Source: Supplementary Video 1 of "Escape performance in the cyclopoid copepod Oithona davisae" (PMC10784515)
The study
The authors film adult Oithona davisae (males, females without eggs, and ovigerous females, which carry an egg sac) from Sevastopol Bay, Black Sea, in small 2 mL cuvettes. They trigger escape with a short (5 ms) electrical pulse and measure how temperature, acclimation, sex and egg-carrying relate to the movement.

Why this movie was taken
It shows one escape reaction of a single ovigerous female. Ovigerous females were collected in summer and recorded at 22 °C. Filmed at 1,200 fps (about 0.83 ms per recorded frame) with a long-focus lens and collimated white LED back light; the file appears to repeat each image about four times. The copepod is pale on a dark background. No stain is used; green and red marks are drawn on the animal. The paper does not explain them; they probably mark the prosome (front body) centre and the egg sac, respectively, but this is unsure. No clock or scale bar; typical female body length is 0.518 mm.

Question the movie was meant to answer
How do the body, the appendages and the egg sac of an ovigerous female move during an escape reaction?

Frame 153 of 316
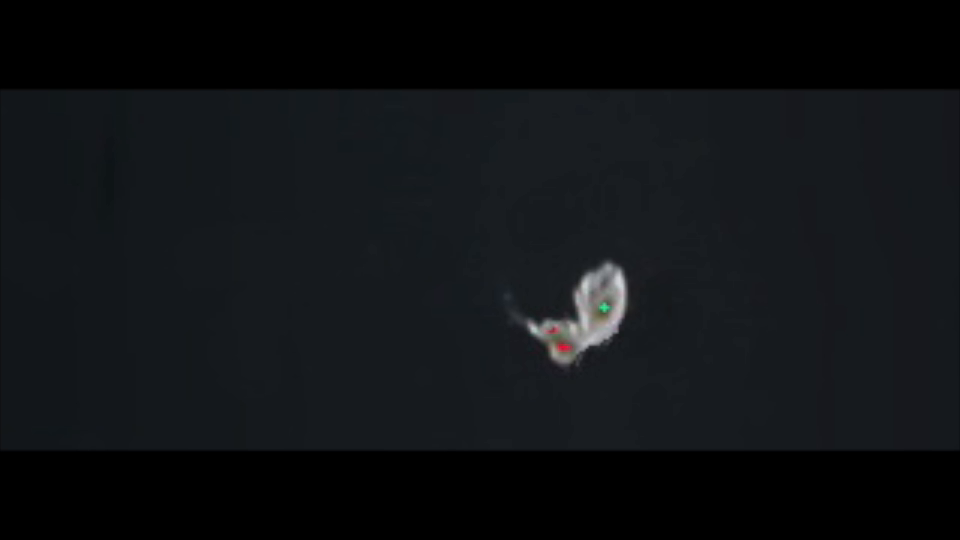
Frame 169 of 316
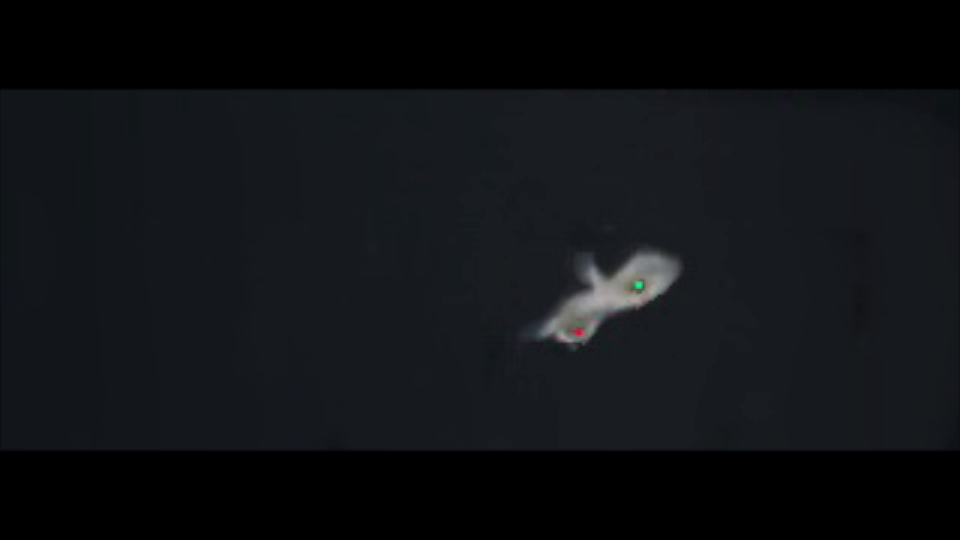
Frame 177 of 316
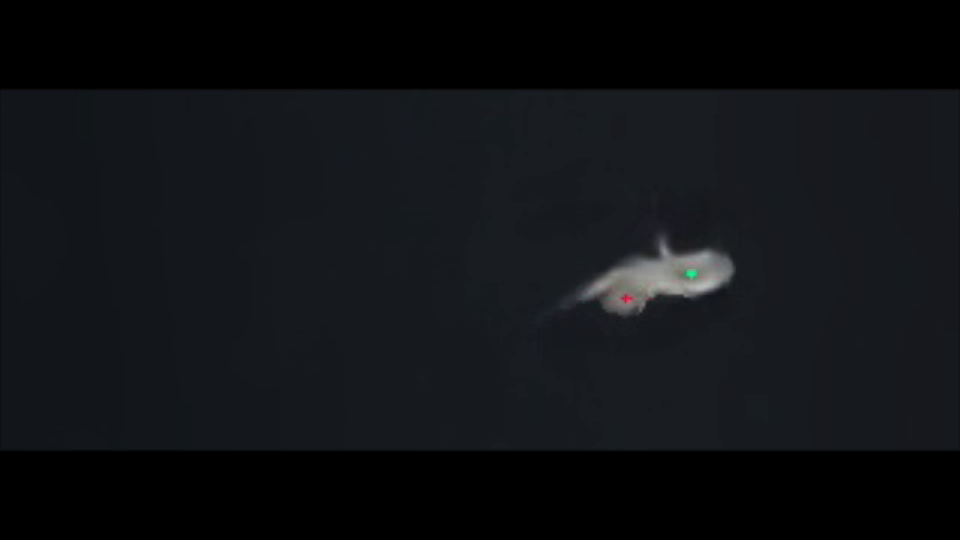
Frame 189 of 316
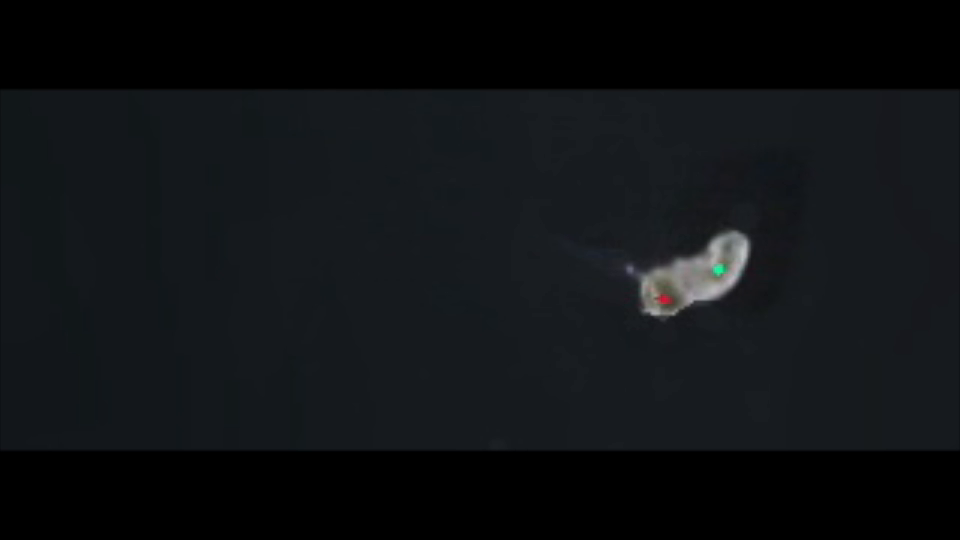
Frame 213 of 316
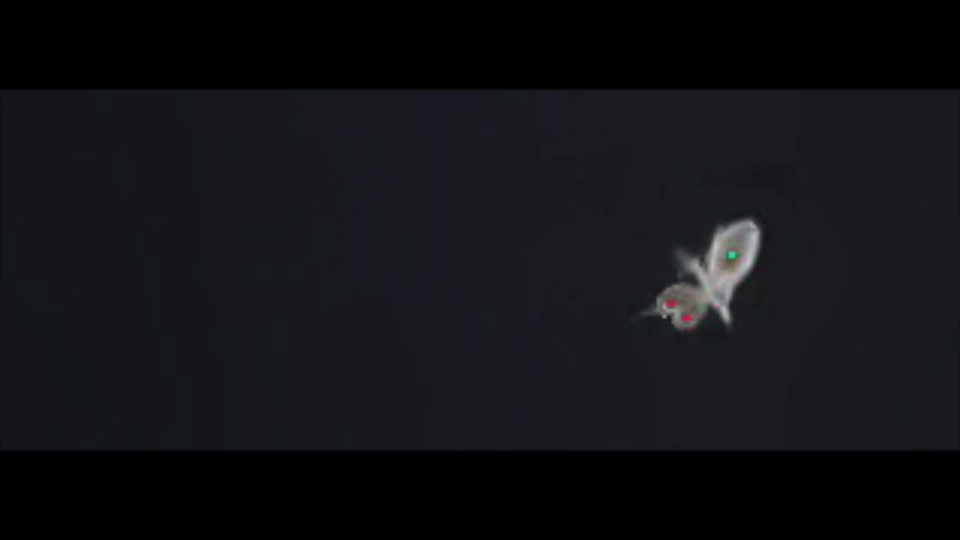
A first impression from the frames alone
The paired sacs separate mostly during folds, so they may hinge apart and not only reveal a body roll. Frames: two lobes stand apart in the folded postures at 152-161, 197-213, 241-259 and 295-304. They merge into one in the extended postures at 169-177 and 268-277. My notes read this mainly as a roll about the long axis. A lobe separation that repeats with the beat suggests another possibility: the sacs may splay at their attachments when the body bends or stops, then be swept together by flow under tow. Against a purely cyclic account, the fold at 107-116 shows one clear mark and the extending body at 223-229 keeps two lobes. Roll probably contributes too. If real, splaying would change the brood's drag within each beat.

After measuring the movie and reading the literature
Egg sacs seem to part; probably viewing angle
In this one filmed escape the two egg sacs of a tiny copepod look separate in most frames of four of seven folds and often look single when she stretches out, but one camera cannot tell a real hinging of the sacs from a turned body and a straightened tail that covers the second sac.

An egg-bearing Oithona carries paired sacs on a tail that folds forward before each kick and straightens during it. The first reader saw two lobes in folds and one in stretches and asked whether the sacs hinge apart.

No available test settles this. There is one animal, one camera and no second movie. My one automated roll gauge, prosome symmetry, found no link with the paired view (p=0.73), so the roll account is not demonstrated either.

What is seen is narrower than stated. The file holds 79 recorded frames, each repeated four times. Two lobes appear in most frames of 4 of 7 folds, up to 27.6 px apart; 2 folds show them in only 2/5 and 1/7 frames, and in one the sacs are cut off. Compact frames are paired in 3/9 before f141 and 14/17 after; extended frames in 0/16 and 7/18.

A simple hinge closed by flow predicts separation at each slow fold and closure at speed. Against it, slow frames before f141 are paired in only 3/12, and the pair stays about 20 px apart through the stroke at f217-229, at up to 16.9 px per frame, becoming single as she slows. For it, two-mark frames are slower overall, and in 3 of 8 transitions the remaining mark lies nearest the midpoint; in 5 it follows one lobe.

I favour projection plus covering, at about 60%. The line between lobes stays roughly transverse to the front body (median 66 degrees, n=31) while the tail swings, as for left and right sacs. Bending about the left-right axis cannot by itself change a rigid pair's projected spacing. In 20 of 20 single-mark frames sampled, tissue lies where a second sac could be hidden; closed sacs would give this too. Head shape and far-side limbs suggest different views in different folds, but I scored them unblinded by eye, and two paired folds lack the limb cue.

The strongest point against is f257-261: as roll it needs about 40 degrees in 0.83 ms, with mark noise allowing 10-60. Nauplii of this species turn at about 10 degrees per ms (PMC3480368), though that is another stage and turn. Tail twist or modest real closing could explain it.

The source paper, in the passages and all figures viewed, treats one oscillating sac and not the pair. Real splaying remains possible at about 20%, in this female only.

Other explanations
A. Real splaying at the attachments, closed by flow (about 20% as a main cause; a small contribution is more likely than that). For: two-mark frames are slower (median 4.4 against 11.5 px per recorded frame); the abrupt 27.6 to 17.8 px drop at f257-261; midpoint survival in 3/8 transitions; no roll signal in the symmetry gauge. Against: slow frames before f141 are paired in only 3/12 against 19/25 later; slow f185-193 and f281-285 are single; pairs persist at 13-17 px per frame at f221-229. Speed and posture vary together, so the correlation cannot separate flow from covering.
B. Whole-body roll alone (about 8%). For: view seems to drift. Against: very fast reversals needed; symmetry gauge negative.
C. Twist of urosome relative to prosome (about 10%). Fits a small prosome change with a large sac change; untested, no landmark.
D. Marking or compression artefact as main cause (about 2%). Marks bias counts, but bilobed outlines at f249-257 do not depend on them.

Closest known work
PMC10784515 (opened): same animal type and movie. Same: the sac oscillates with fold and stretch. Differs: no sac-to-sac separation. What is left as new is only the apparent pairing, its restriction to part of the sequence, and the open question of its cause.
PMC3480368 (opened, passages): O. davisae and other nauplii may rotate about the long axis in jumps and turn at about 10 deg per ms; supports roll as a known kind of motion, but nauplii carry no sacs.
PMC13725759 (opened, passages): 3D tracking of harpacticoid escapes; no passage on egg sacs or body roll found.
The paper cites Kiorboe et al. (its ref 21), high-speed filming of ovigerous and non-ovigerous O. davisae; not found by my search and not read. Nine searches gave no title or opening on relative motion of paired sacs; this covers open papers only.

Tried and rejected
Prosome width as roll gauge: slightly larger in two-mark frames (50.8 against 46.0 px, p=0.008), legs contaminate it, not used. Mirror-symmetry roll gauge: no association and not validated, reported as counting against roll. Mark-free waist scan: usually ran into the body. Survival of one mark: mixed, 3 of 8 midpoint, 5 of 8 one lobe. Brightness at the predicted hidden sac: did not separate occlusion from closing. Edge-cut f61-81 and f305-313 left out of the correlations.

